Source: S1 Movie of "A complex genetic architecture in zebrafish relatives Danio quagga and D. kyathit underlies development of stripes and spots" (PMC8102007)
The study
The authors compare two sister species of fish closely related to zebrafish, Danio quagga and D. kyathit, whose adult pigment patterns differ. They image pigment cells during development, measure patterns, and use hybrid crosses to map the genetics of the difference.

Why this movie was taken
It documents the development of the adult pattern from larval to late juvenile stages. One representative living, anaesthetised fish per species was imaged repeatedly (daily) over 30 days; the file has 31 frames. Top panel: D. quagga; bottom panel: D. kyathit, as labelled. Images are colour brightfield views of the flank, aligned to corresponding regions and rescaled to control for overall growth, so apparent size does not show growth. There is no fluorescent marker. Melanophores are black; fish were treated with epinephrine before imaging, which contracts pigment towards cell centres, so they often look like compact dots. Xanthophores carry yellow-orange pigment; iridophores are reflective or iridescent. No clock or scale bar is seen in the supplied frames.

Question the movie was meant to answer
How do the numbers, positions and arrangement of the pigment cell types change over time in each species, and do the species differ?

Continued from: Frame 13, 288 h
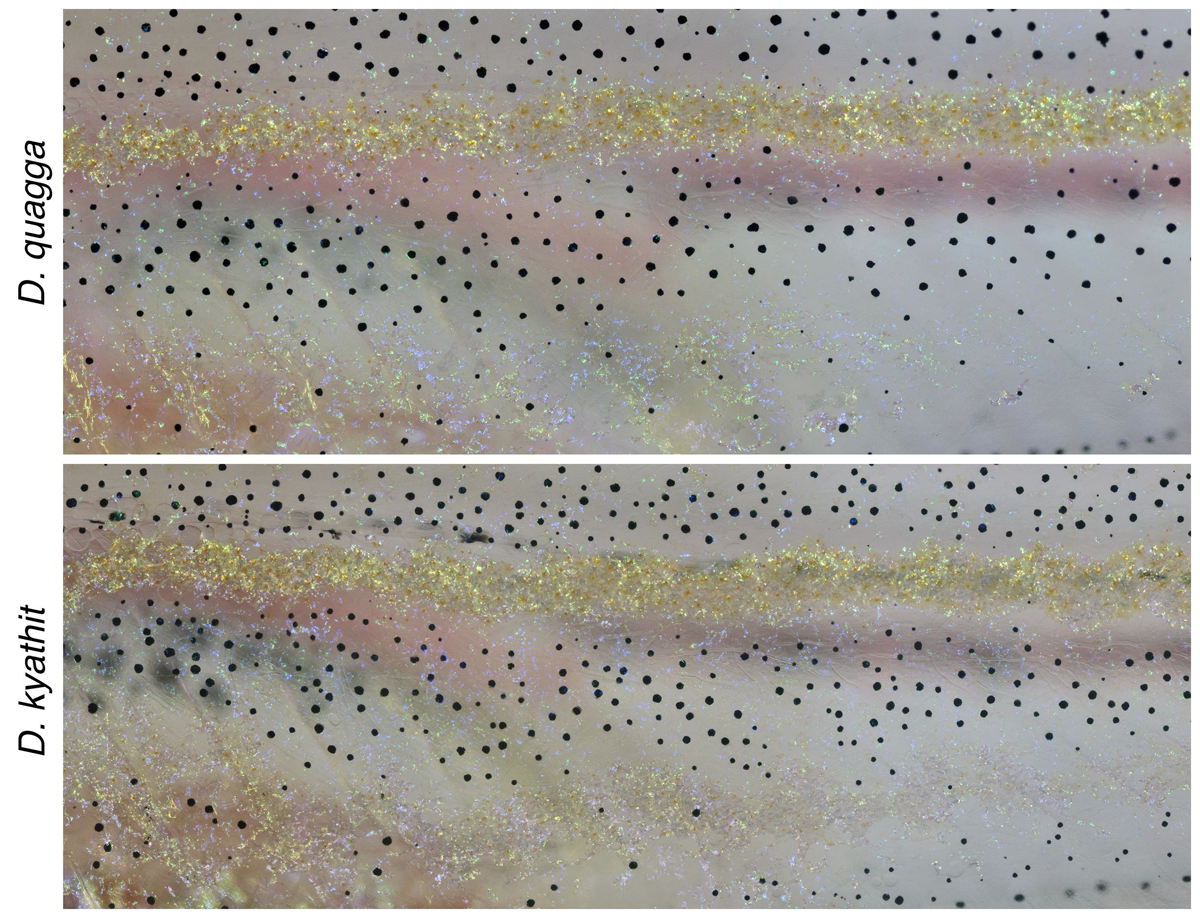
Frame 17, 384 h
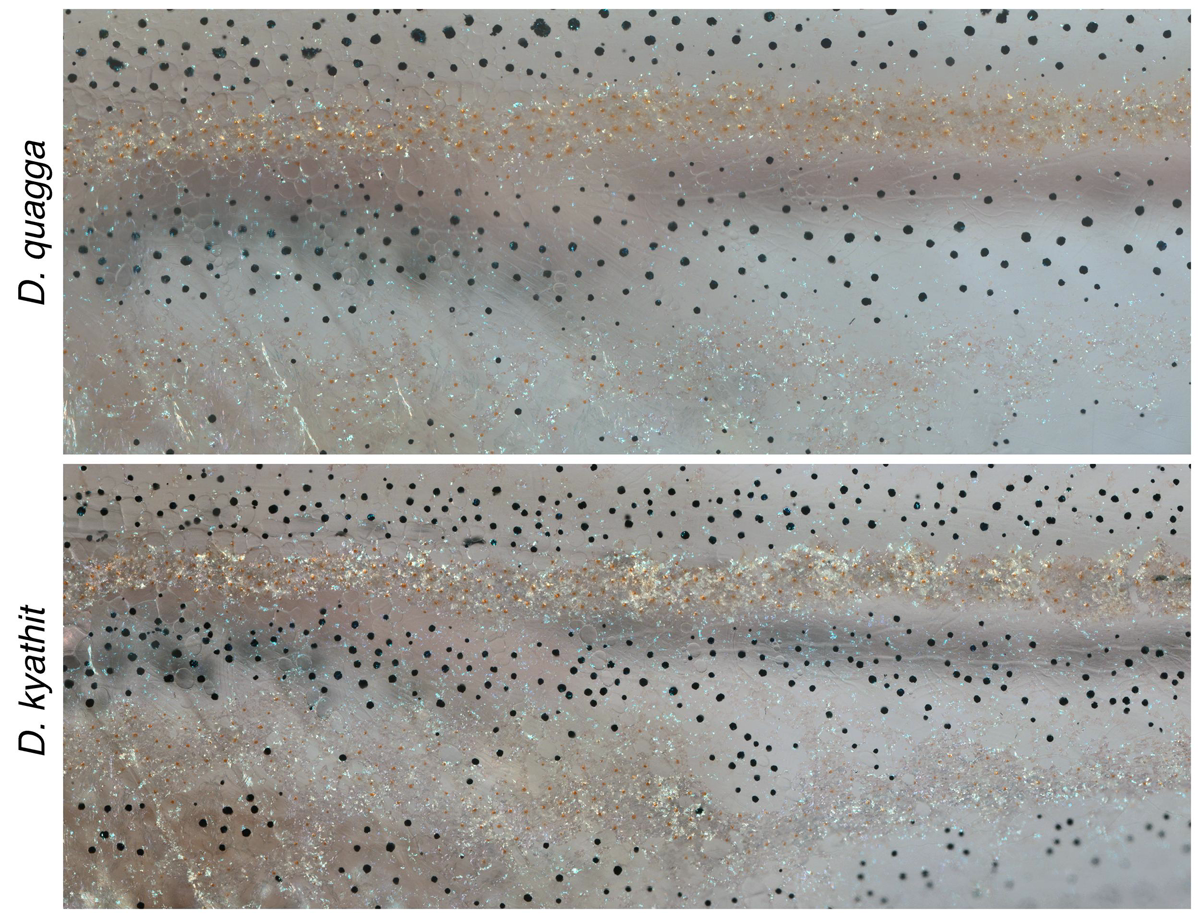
Both fish are now extending the pattern ventrally, as xanthophores multiply among the loose iridophores of the presumptive second interstripe. In *D. quagga*, the few orange spots present earlier become many on the anterior belly by 312 h and reach the posterior flank by 360–384 h. Iridophores there now form a faint band reaching posteriorly, so *D. quagga* builds this interstripe later rather than lacking it. *D. kyathit*'s band is denser and still has more orange spots.

Melanophore arrangement diverges further. *D. kyathit* adds melanophores on both sides of this band, in uneven groups, and new clumps form below. At mid-flank, a cluster bulges ventrally from the belt: its leading cells lie about two cell spacings farther ventrally at 384 h than at 288 h, while a melanophore embedded in the iridophore band beside it stays put. The advance comes in small daily steps, so short migrations probably combine with added cells to build the bulge, a possible precursor of a broken pattern. *D. quagga*'s ventral melanophores remain sparser and more evenly spaced, with little net addition, so the catch-up seen at 288 h has slowed.

Large, rounded, clear cells appear beside the anterior first interstripe in *D. quagga* by 336 h and multiply by 384 h. They are probably subcutaneous adipocytes, a fat depot also found on the zebrafish trunk [PMC8069137].

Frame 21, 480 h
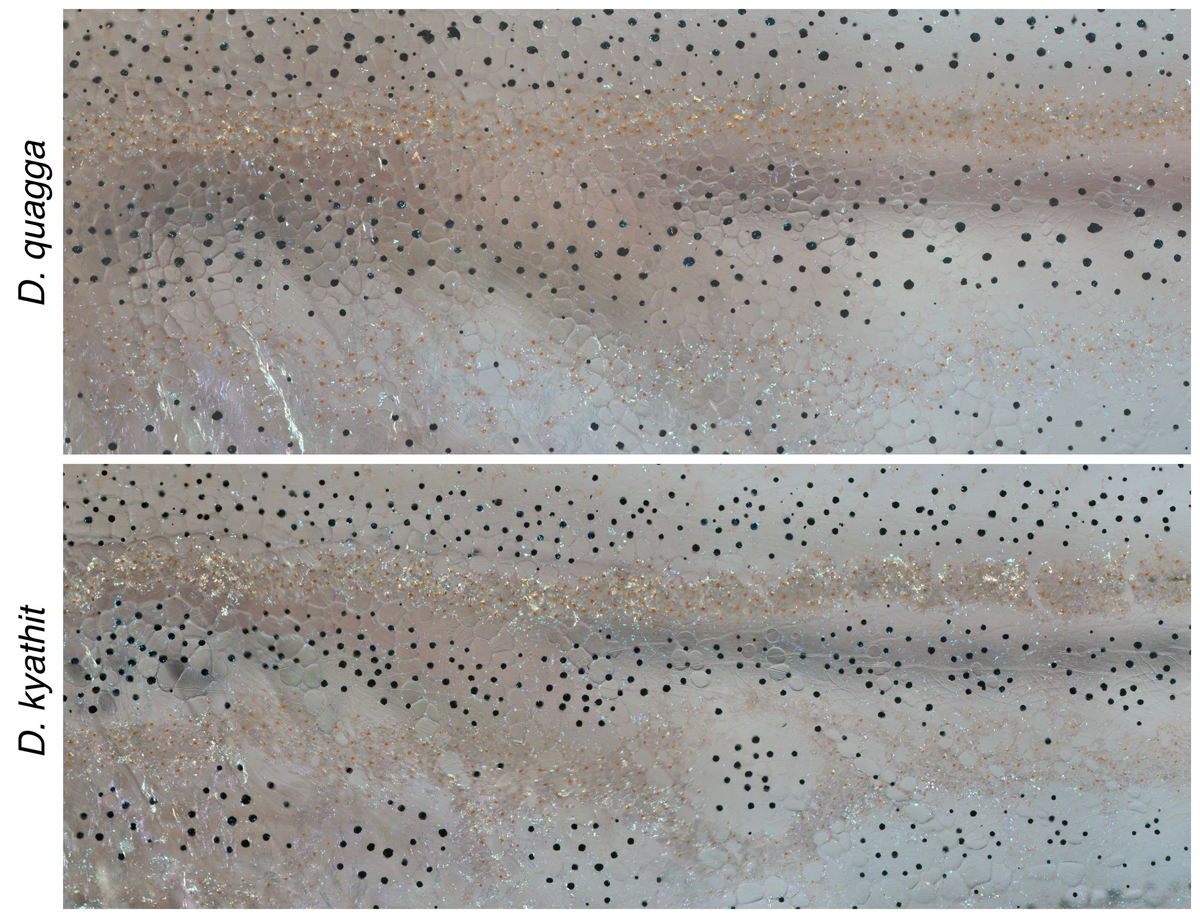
*D. kyathit* is now dividing its ventral melanophores into spots, while *D. quagga* keeps its melanophores in broad, more even bands. The mid-flank cluster keeps most of the same cells and gains a few: a small, probably new one appears at its edge, and another shifts ventrally from the tip of the belt between 432 and 480 h to join it. Orange-speckled light cells fill the space above, leaving a melanophore island with a largely pigment-free halo. Another clump fills in below the second interstripe, with gaps between it and its neighbours. In zebrafish, xanthophores retract their protrusions to make way for arriving melanophores [PMC5155543], and similar exclusion could sharpen these borders, so short migration, new differentiation and exclusion probably act together.

In *D. quagga*, small, probably new melanophores appear along both margins of the first interstripe anteriorly, a few within it, mostly by 432 h, so the slowdown noted at 384 h was temporary. Its first ventral stripe is more evenly spaced, with nearest neighbours about 1.6 times farther apart than chance predicts, against 1.3 times in *D. kyathit*. Its second interstripe gains xanthophores but few melanophores, and the sparse row below it begins to fill.

The probable adipocytes now pack into polygonal sheets in both fish.

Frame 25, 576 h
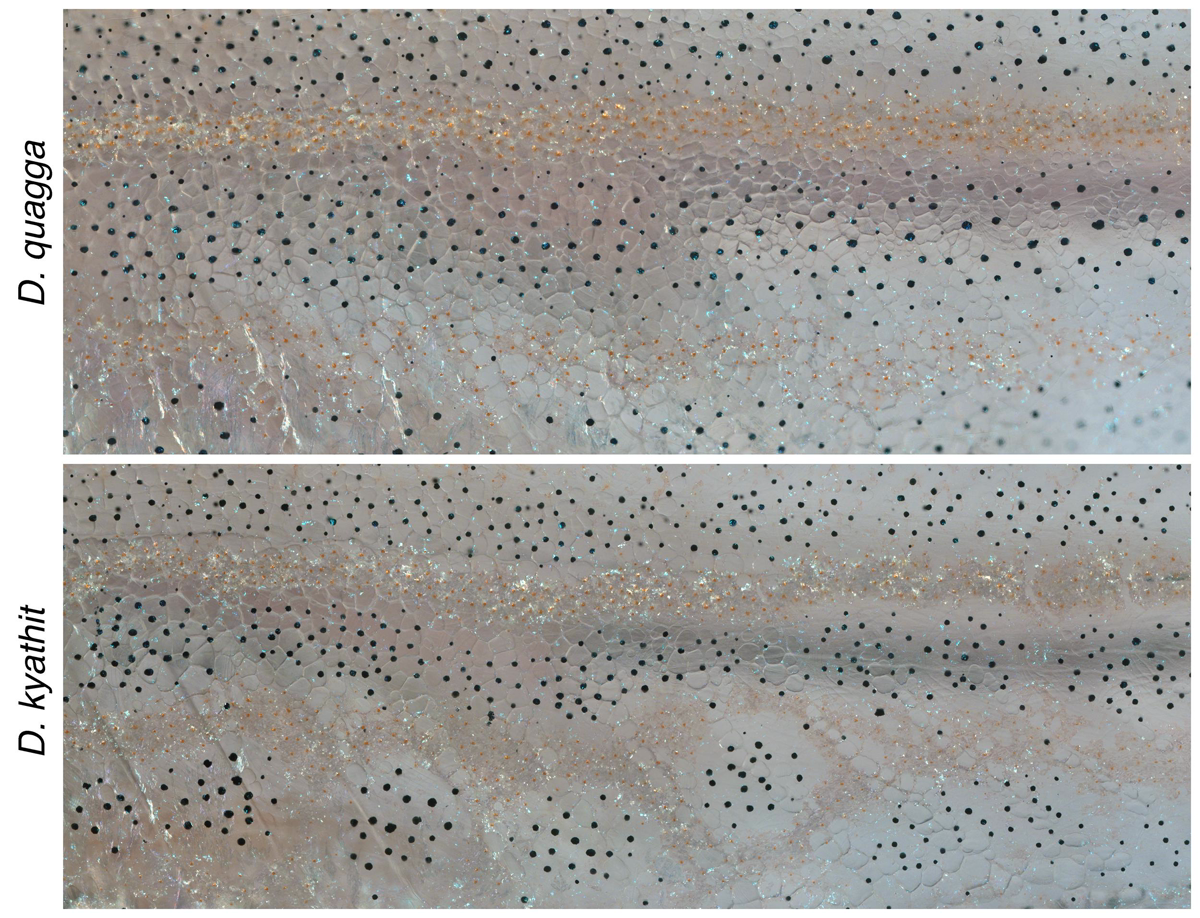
Both fish are now refining the pattern largely in place. About nine in ten melanophores in each fish can be matched from one day to the next within a fraction of a cell spacing, so migration is limited and change comes mostly from added cells. In *D. quagga*, small, probably newly differentiated melanophores fill in beside the first interstripe and in the dorsal stripe. The second interstripe's xanthophores stand out more anteriorly; its orange spots are now about as numerous as *D. kyathit*'s, though its iridophores remain looser. Dorsal *D. quagga* melanophores expand in one patch at 504 h and in a different, more anterior one at 528 h, then are compact again, so pigment aggregation varies locally from day to day.

In *D. kyathit*, the clumps below the second interstripe gain melanophores, most clearly in the middle of the row, while the gaps between them persist. The isolated island grows from about 16 to 20 cells without spreading across its pale halo, and fine orange cells border it more completely. Local differentiation plus exclusion at xanthophore borders could stabilize these spots, although the movie cannot separate the two. Faint orange wisps among dorsal melanophores may be xanthophores within the stripe.

The polygonal cells spread ventrally in *D. quagga* and persist over several days, making adipose expansion more likely than a focus effect alone.

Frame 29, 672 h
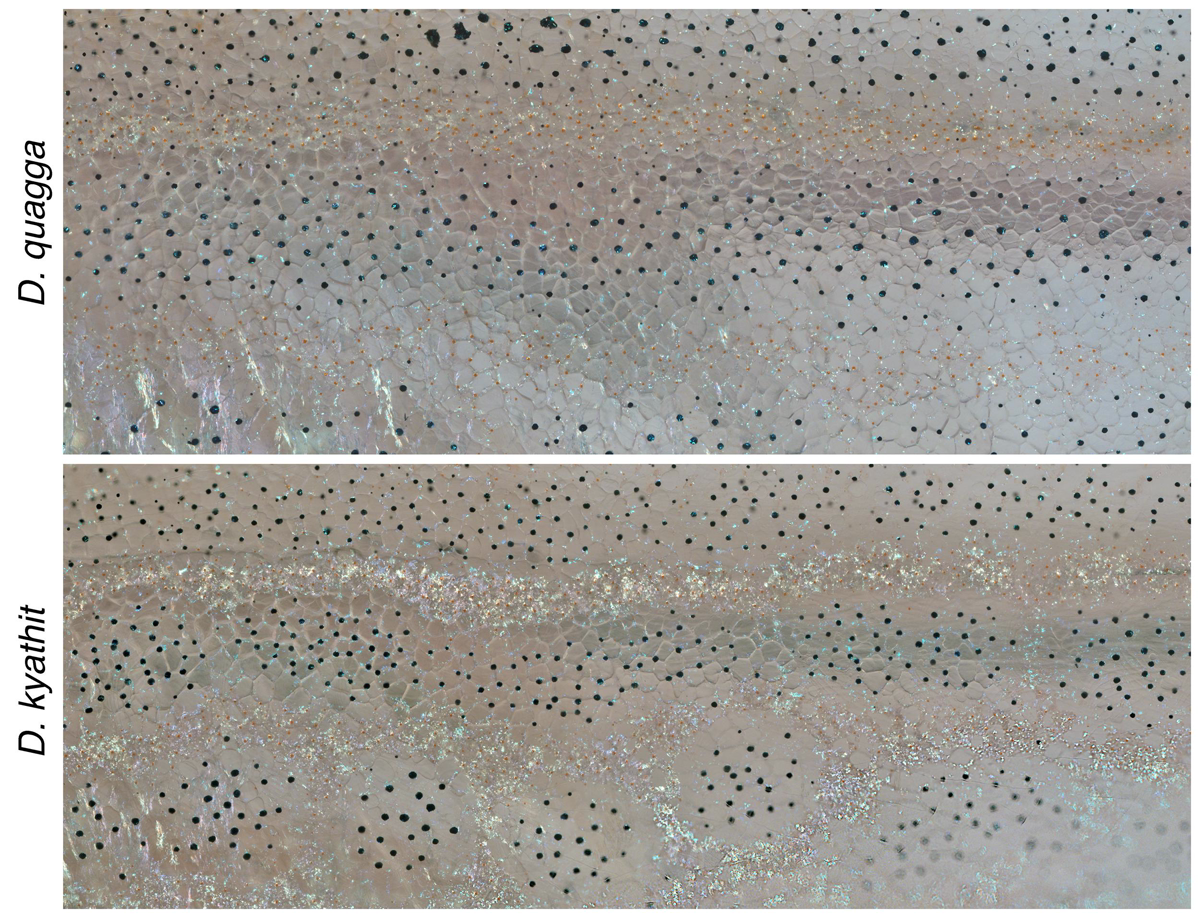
Both fish now largely hold the pattern they have built, with no clear net gain of melanophores across the flank. In *D. kyathit*, the island and the clumps below the second interstripe keep their positions and gaps, while the island itself still gains a few cells, from about 20 to 24, mostly at its rim. Iridophores in that interstripe glint strongly at 672 h, encircling the island but leaving its interior mostly clear. They appear too abruptly to be mainly new cells, so a change in lighting angle or platelet reflectivity probably reveals an existing network. It shows that interstripe-type tissue surrounds the spots, consistent with mutual exclusion maintaining them.

*D. quagga* keeps its bands around a looser second interstripe. Patches of its melanophores are expanded at 600–624 h and mostly compact again by 648 h. The patch lies in different cells on the two days, so the incomplete aggregation does not belong to a fixed set of cells. While dispersed, neighbouring cells nearly abut with little overlap, suggesting that contact-dependent spacing could keep the stripe evenly filled.

Xanthophores look fainter at 672 h in both fish, but their orange spots are about as numerous as before, so this probably reflects lighting or pigment state rather than cell loss.

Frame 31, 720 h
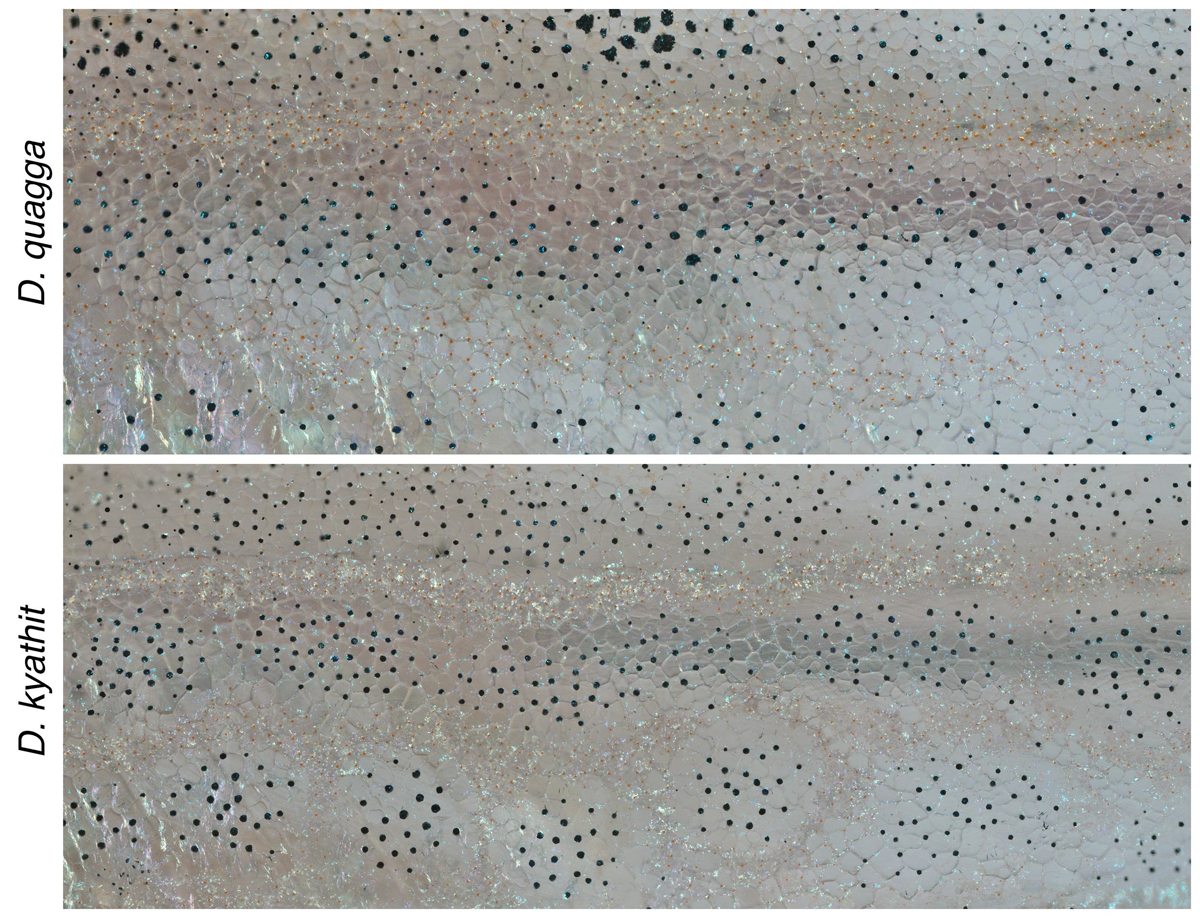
Both fish end the series maintaining their patterns, with little clear net change in melanophore number. In *D. kyathit*, the isolated island and neighbouring ventral clumps keep their shapes, pale margins and intervening gaps, so the spots are stable over days. The belt above them is also unevenly grouped anteriorly, with the same gap at 672 h and 720 h, so this is an established irregularity rather than a new break. *D. quagga* keeps broad melanophore bands around its second interstripe; nearest neighbours in its first ventral stripe lie about 1.6 times farther apart than chance predicts, against about 1.25 times in *D. kyathit*.

The bright iridophore network in *D. kyathit* dims by 696 h while its cells remain as fine flecks, supporting a change in reflection at 672 h rather than gain and loss of cells. *D. quagga*'s orange spots are distinct in the second interstripe at 720 h and at least as numerous as before, arguing against xanthophore loss. Its dorsal melanophores, compact at 696 h, are patchily expanded at 720 h, again reflecting incomplete pigment aggregation.

Overall, the species differ mainly in ventral pattern timing, melanophore abundance and clustering; the movie cannot identify which interaction causes this.

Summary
Neural crest-derived iridophores, melanophores and xanthophores build the adult flank pattern; in zebrafish, interactions among them sort stripes from interstripes. At 0 h, melanophores mainly occupied larval rows, with sparse iridophores ventral to the myoseptum. Iridophores filled the first interstripe, nearly continuous by 144 h. Dispersed, probably new melanophores were numerous in *D. kyathit* by 48 h; in *D. quagga* they increased sharply at 72–96 h. They largely avoided the iridophore band, marking stripe territories. Orange specks, probably larval xanthophores, were visible at 24 h; yellow pigment filled the band by 96 h and became distinct spots from 120 to 216 h. A second ventral interstripe followed: *D. kyathit* had a connected iridophore network with xanthophores by 216 h, while *D. quagga*'s first few appeared there at about 240 h and its looser band filled later. From 288 to 384 h, *D. kyathit*'s ventral melanophores became clumped, and by 480 h formed an isolated island and spots, which persisted to 720 h. *D. quagga* kept broader, more even bands. Added cells, probably by differentiation, appeared to contribute more than long migrations, but short shifts helped build and isolate the island.

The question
The movie answers this partly. In both fish, melanophores multiply and leave the larval layout as iridophores, then increasingly distinct xanthophores, define interstripes (0, 144, 288 h). The fish differ: *D. kyathit* has more melanophores, especially ventrally (about 550 against 420 detected in the field at 720 h), and an earlier second interstripe with denser iridophores (216, 288 h), then separate ventral spots (480, 720 h), although its dorsal stripe and first interstripe remain recognizable. *D. quagga* has sparser, more evenly spaced melanophore bands, and its visible xanthophore spots in the second interstripe catch up by about 576 h. With one fish each, this cannot establish a species difference. Lighting makes iridophore and xanthophore counts approximate, epinephrine response alters melanophore size, and daily images follow only some cells, so differentiation, migration and loss are incompletely separated.

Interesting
1. The *D. kyathit* island sits in a halo nearly free of orange cells and most visible iridophores (480–720 h). Melanophores may exclude other pigment cells beyond their contracted bodies, perhaps through extended processes. The halo is clear, its cause uncertain. Ablate the island and see whether xanthophores and iridophores invade; membrane labels would reveal processes.

2. *D. kyathit*'s myoseptal melanophore row outlasts *D. quagga*'s, with fragments still visible to about 240 h. Later exit, slower loss or weaker iridophore covering could explain it. I am fairly sure of the delay in these fish, less of its cause. Photoconvert row cells in several fish per species and track them.

3. Neighbouring *D. quagga* melanophores stay expanded in patches despite epinephrine (504–528, 600–624, 720 h). The patch shifts along the flank from day to day, which argues against fixed local receptor sensitivity and favours uneven drug access, handling or nerve input. The patches are clear; the physiology is a guess. Time-lapse skin explants under uniform epinephrine doses, with and without adrenergic blockers.

